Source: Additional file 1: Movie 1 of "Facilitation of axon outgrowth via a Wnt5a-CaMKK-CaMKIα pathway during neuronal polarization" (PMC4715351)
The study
The authors image calcium in young excitatory neurons migrating through the embryonic mouse cortex, and ask whether the secreted protein Wnt5a affects their calcium signalling and the growth of their axons and dendrites.

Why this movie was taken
It records migrating neurons without any added stimulus. Embryos of ICR mice were electroporated in utero with TagRFP, a red volume-filling protein that marks migrating neurons. After 65-70 h, 300 µm acute coronal slices were loaded with Fluo-4 AM, a calcium dye that brightens when calcium rises, and imaged by confocal microscopy at 37 °C. All panels are in false colour (dark purple low, yellow to white high). Left: Fluo-4 over the wider field, with a line between the cortical plate (CP) and intermediate zone (IZ), and two boxes. Middle: boxed areas enlarged, Fluo-4 (CP top, IZ bottom). Right: the same areas, TagRFP. The printed clock runs from 0 to 1216 s, about 8 s per frame if evenly spaced. No scale bar is shown.

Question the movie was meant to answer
What does calcium do over time in unstimulated migrating neurons in the CP and the IZ?

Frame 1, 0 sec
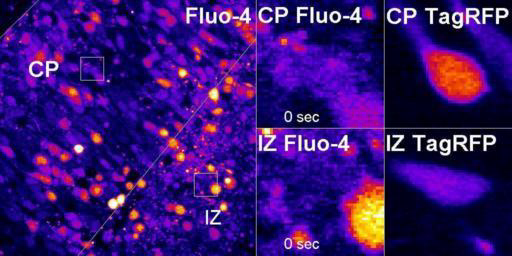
Young excitatory neurons are climbing from their birthplace through the intermediate zone (IZ) into the cortical plate (CP). In other work, many pass through a multipolar stage in the IZ, become bipolar, then follow radial glial fibres outward, with a leading process ahead and often a growing axon behind. Calcium can enter through voltage-gated channels, transmitter receptors or TRP channels, or leave internal stores, and its rises can influence the cytoskeleton during migration and neurite growth. This recording asks what calcium does with no added stimulus, the baseline against which Wnt5a effects can be judged.

The boxed CP neuron already looks bipolar: TagRFP fills a teardrop soma that narrows into a process pointing away from the IZ, probably toward the pia. The IZ neuron is slender, tapering in a similar direction, and contains less TagRFP. Fluo-4 in the CP soma is only a little above its surroundings, and the IZ soma overlies a patch darker than its surroundings, which fits low calcium, poor dye loading or both. The intense Fluo-4 at the edge of the IZ box belongs to a neighbour without matching TagRFP. Across the tissue, scattered cells shine strongly, many near the CP-IZ border, among dimmer ones. Because Fluo-4 AM loads cells unevenly, a single frame cannot separate active cells from heavily loaded or damaged ones; changes over time are needed.

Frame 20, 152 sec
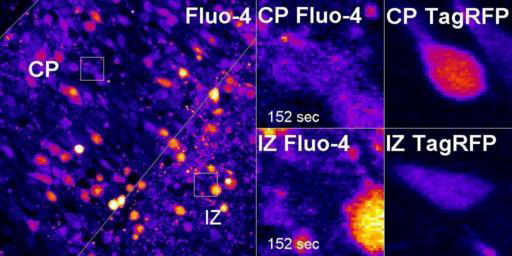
CP neurons fire together in local patches, and the boxed CP neuron joins one of them. At 144 s about a dozen CP cells, spread over several cell widths between the boxed neuron and the pial side, brighten at once. Fluo-4 rises across the whole TagRFP-filled soma of the boxed neuron and in the cell adjoining it, then mostly fades by 152 s. TagRFP does not jump with it, so this is a calcium rise and not a focus shift. Two smaller patches lit earlier: one on the pial side of the box at 40-48 s, the second of those frames showing cells slightly nearer the IZ, and another deeper in the CP at 104 s. Each lasts only one or two 8 s frames, so the true peaks may be missed. In mouse neocortical slices, correlated calcium activity is already reported at embryonic day 16 and depends on action potentials and voltage-gated calcium channels [PMC4877528]. Something similar is probable here, but the movie does not report voltage.

The boxed IZ neuron stays at resting calcium. Neither soma advances by more than a small fraction of its length. That is expected, since in other work these neurons average roughly 4 to 7 micrometres per hour in the IZ [PMC3904877], well under a micrometre here.

Most of the brightest cells along the CP-IZ border, including the IZ cell's neighbour, hold their intensity, fitting heavy dye loading, damage or sustained high calcium.

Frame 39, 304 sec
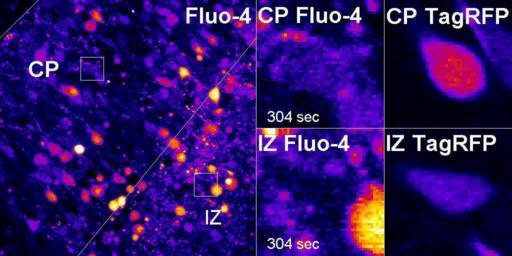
CP neurons now fire in a rapid run of local, synchronous events, and the boxed CP neuron takes part in two. One patch lights on the pial side of the CP at 184 s. A second lights at 200-208 s beside the persistently bright, elongated CP cell, on the IZ side of the CP box. A third lights at 224 s at the other end of the CP. At 232 s the boxed CP soma, its adjoining cell and a radial band of cells running toward the IZ brighten together. At 264 s a patch nearer the pia lights first, and by 272 s the activity includes cells closer to the IZ, the boxed neuron among them. That order suggests spread toward the IZ, although two frames are a thin record of it.

In the boxed neuron, displayed Fluo-4 about doubles at 232 s and again at 272 s, fills the TagRFP outline, falls by more than half in the next frame and is back to baseline by about 304 s. TagRFP does not rise in parallel. Fast entry or store release followed by slower clearance would fit. Neighbours rising within one frame of each other point to a shared drive. In other work, synchrony at this age often depends on gap junctions, alongside action potentials [PMC4877528]; this recording cannot tell which acts here.

The IZ neuron stays at resting calcium, and its intense neighbour remains steady, again favouring heavy loading or sustained high calcium.

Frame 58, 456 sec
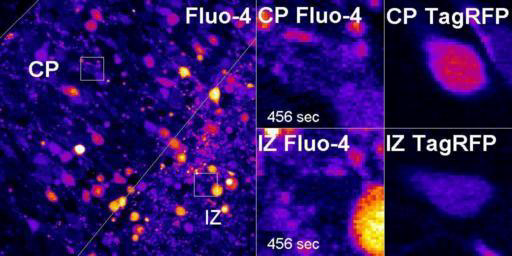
Spontaneous calcium activity also occurs in the IZ, mostly in single cells and more slowly than in the CP patches. One small cell, several cell widths inside the IZ beyond the IZ box, begins to rise by 408 s, peaks near 432 s and is fading at 456 s. It fires without obvious partners, so a cell-intrinsic trigger is possible. Another IZ cell near the other end of the CP-IZ border brightens over more than a minute and is still high. A round cell at the CP edge of the border rises near 336 s, falls, and rises again near 400 s, so single cells can repeat within about a minute.

The boxed IZ neuron shows only a faint swell at about 360-376 s. It matches the outline of the TagRFP-filled soma and then subsides, so it may be a small calcium rise, but it is close to the noise.

The CP is quieter than in the previous interval. One brief patch of several cells, around the intensely bright round CP cell, lights at 384 s and is nearly gone in the next frame. The boxed CP neuron does not fire, and its Fluo-4 keeps sinking slowly to a lower baseline; lower resting calcium, bleaching or dye loss could all contribute. A small spot brightens beside its soma from about 352 s and persists, but it lies outside the TagRFP-filled cell, so it probably belongs to a neighbouring cell or process.

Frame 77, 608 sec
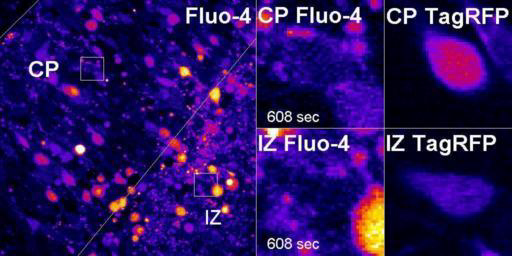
Spontaneous calcium activity continues in the CP, now with a longer time course. Two neighbouring CP neurons, beyond the intensely bright round CP cell and away from the IZ border, start to rise at about 528 s, are clearly brighter by 560 s and still raised at 608 s. They have stayed up for more than a minute, whereas the earlier CP patches recovered within a few frames. If this is a true rise, calcium entry or store release is probably outlasting clearance. The two cells could share a trigger or simply coincide. A slight focus shift could also contribute, because a TagRFP-filled process near the boxed IZ neuron fades at about the same time.

Slow rises also occur along the border. The round cell at the CP edge of the border, which rose twice before, rises a third time from about 488 s and has faded by 608 s. The IZ cell that had been brightening slowly peaks near 464-472 s, falls to about half by 536 s, then partly recovers. Rises that repeat and reverse like this fit calcium regulation better than damage.

Both boxed neurons stay at resting calcium: neither soma shows a Fluo-4 rise and decay, while TagRFP in both somata is nearly constant. No CP patch as large as those before 280 s appears, so synchronous activity is sparser now, and both boxed neurons remain quiet for minutes at a time.

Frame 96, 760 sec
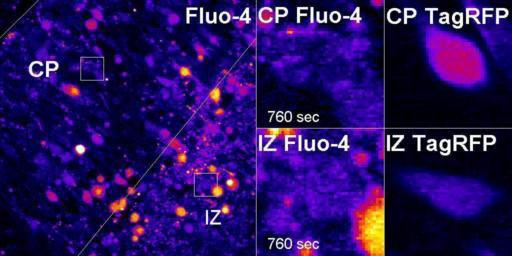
The boxed IZ neuron fires a spontaneous calcium transient, and by 760 s it is already recovering. Its soma is dark through 736 s, starts to rise at 744 s and peaks at 752 s, when displayed Fluo-4 is about three times its resting level and matches the TagRFP outline from end to end. By 760 s nearly half of that rise is gone. TagRFP barely changes, and the intense neighbour does not brighten with it, so an intracellular calcium rise fits better than a focus shift. The earlier darkness therefore largely reflected low resting calcium rather than a lack of dye. Calcium entry or store release briefly outpaced clearance, with no stimulus added. Another IZ cell, the slow one near the far end of the border, jumps to a raised plateau from 728 s, but it lies well away and rises earlier, so a common trigger is only a guess.

In the CP, a synchronous patch on the pial side of the box lights at 640 s and has largely faded by 648 s, when a few cells nearer the IZ are brighter. It occupies the same area as the patches at 40, 144 and 264 s, so this group can fire again after several minutes. The two neurons that rose from 528 s dim steadily after about 640 s, supporting a transient of roughly two minutes, although slight drift may contribute. The boxed CP neuron stays at rest and does not join the 640 s patch.

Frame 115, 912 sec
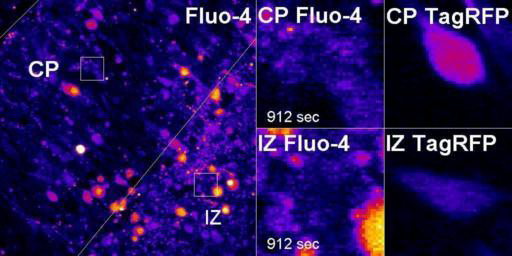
The boxed IZ neuron clears its calcium and returns to rest. After the 752 s peak its Fluo-4 falls steadily and is close to baseline by 784 s, then the dark patch persists through 912 s. The main rise took one to two frames and the recovery about 30 s, slower than the one-frame fall of the CP patches by eye but similar to the tail in the boxed CP neuron. TagRFP dims only slightly and gradually, and the intense neighbour stays bright, so a focus shift explains the pulse poorly. Pumps, exchangers or store reuptake probably restored the low resting level; the frames cannot distinguish these, and 8 s sampling may have missed the true peak. No second transient follows in over two minutes, so this neuron fires rarely.

Elsewhere in the IZ, two cells near each other brighten in the same frame at 856 s and fade within a minute, so close IZ cells sometimes coincide, though this happens on a far smaller scale than in the CP.

In the CP, the group near the pial side flashes again at 880 s, four minutes after its 640 s event, and is back down in the next frame. The boxed CP neuron lies outside this patch and stays at resting calcium. The patch recurs in one place while its neighbours stay quiet, so the drive is probably local rather than shared by the whole CP.

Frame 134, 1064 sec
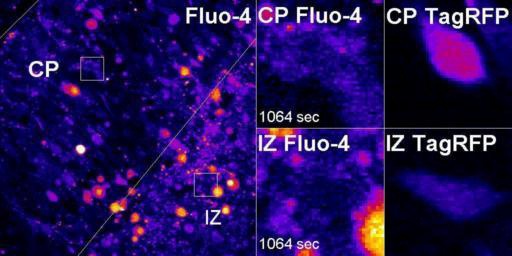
The pial-side group of CP cells fires again, in one of the strongest synchronous events since the early run. By 1008 s a patch several cell widths across lights up from near baseline; it is much weaker at 1016 s and gone by 1024 s. A fainter flash follows in the same place at 1040 s. Its edges are diffuse, so it may include fine processes or cells just above or below focus as well as somata. Fluo-4 labels all cell types, so glia could contribute, but the place and the near-instant onset match the earlier patches in which separate somata were visible.

Both boxed neurons stay at resting calcium through this. The IZ neuron's soma remains over its dark Fluo-4 patch, so nearly five minutes have passed since its transient without a clear repeat. The CP neuron sits outside the patch and only flickers.

Other cells act alone. One CP neuron, several cell widths from the pair that rose from 528 s, brightens by 960 s and is weak again by 992 s, while that pair stays dim. An already bright cell at the CP-IZ border rises further from 960 s, is strongest near 976 s and then partly subsides, so some bright cells still regulate calcium.

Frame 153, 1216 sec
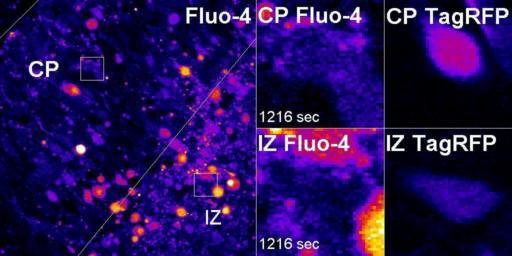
A neighbour of the boxed IZ neuron, on its CP side, fires a strong spontaneous calcium transient while the boxed neuron stays at rest. Its soma-sized Fluo-4 signal is nearly absent at 1176 s, rises at 1184 s, peaks near 1192 s and has partly faded at 1216 s, fitting rapid entry or store release followed by slower clearance. It lacks matching TagRFP, so its cell type is unknown. The adjacent soma stays dark, so this pulse did not visibly spread to it. An elongated IZ cell or process near the far end of the border also rises by 1160-1168 s and remains raised.

In the CP, synchronous patches continue: the pial-side group flashes at 1104 s with cells nearer the IZ following at 1112 s, and another group lights at 1160 s at the far end of the CP. The boxed CP neuron joins neither. Its soma has moved steadily toward its leading process over the movie; nearby Fluo-4 landmarks shift too, and after allowing for them the net advance is perhaps a fifth of the soma's length, consistent with slow migration. The IZ soma moves only with its surroundings.

Over 20 minutes, unstimulated CP cells fire mainly in brief local groups, most often in the first 280 s, while visible IZ rises are mostly in single cells. Both boxed neurons gave clear transients, the CP one at 144, 232 and 272 s and the IZ one at 752 s; two cells cannot establish a difference between zones.

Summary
Young neurons in the embryonic cortex mostly hold calcium low, probably because pumps and exchangers balance a small leak. In the CP this rest is broken by brief, local, synchronous events: groups of several to about a dozen neighbouring cells brighten within a frame or two of each other and fade within a few frames. About eight groups fire in the first 280 s (40, 104, 144, 184, 200, 224, 232 and 264-272 s), and about seven in the remaining fifteen minutes (384, 640, 880, 1008, 1040, 1104 and 1160 s). One pial-side group recurs in the same area. The boxed CP neuron joins three events, at 144, 232 and 272 s, then stays quiet. The boxed IZ neuron shows one clear transient, peaking at 752 s and nearly over by 784 s, and perhaps a faint one near 368 s. Other IZ cells fire mostly alone, as at 432 s and 1192 s, and some cells near the border show rises of a minute or more that repeat. Several intense cells stayed bright, fitting heavy loading, damage or sustained calcium. The CP soma advances slowly toward its leading process.

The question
The movie answers this largely. Unstimulated cells in both zones show spontaneous calcium rises between quiet periods of seconds to minutes. In the CP most of the visible activity is synchronous within local patches, lasting one or two 8 s frames with a tail of up to about 30 s; in the IZ it is sparser and mostly single-cell. Both boxed, TagRFP-filled migrating neurons fire: three clear transients in the CP neuron, one in the IZ neuron. Most other active cells are not shown by TagRFP to be migrating neurons. Two labelled cells in one slice cannot show whether zones differ, 8 s sampling may miss brief events, and the calcium source remains unknown. Correlated activity that needs action potentials and voltage-gated calcium channels is reported in mouse slices from embryonic day 16 [PMC4877528], so it is a probable explanation for the CP patches.

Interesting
1. Several CP events seem to travel: at 40-48, 200-208, 264-272, 640-648 and 1104-1112 s the second frame shows activity nearer the IZ, by roughly one to three cell widths. Local coupling or transmitter release could carry it. Confidence is moderate, because each case rests on two frames and others, such as 1008-1016 s, do not move. Faster imaging with gap-junction, sodium-channel or receptor blockers would test it.

2. The CP soma advances by perhaps a fifth of its length relative to nearby landmarks, at a fairly steady pace, although its three transients all fall in the first 272 s. Somatic transients may not pace each step. Confidence is low, because the tissue deforms as well. Hours of drift-corrected imaging with a ratiometric genetically encoded sensor would test this.

3. CP events become rarer after 280 s while many moderately bright CP somata fade. Activity may settle after slicing, but TagRFP in the boxed cells also dims by about 40%, so bleaching or focus loss probably contributes; confidence in a real decline is low to moderate. Varied light exposure, a ratiometric sensor and a death marker would separate these, and identify whether persistently bright cells are damaged.

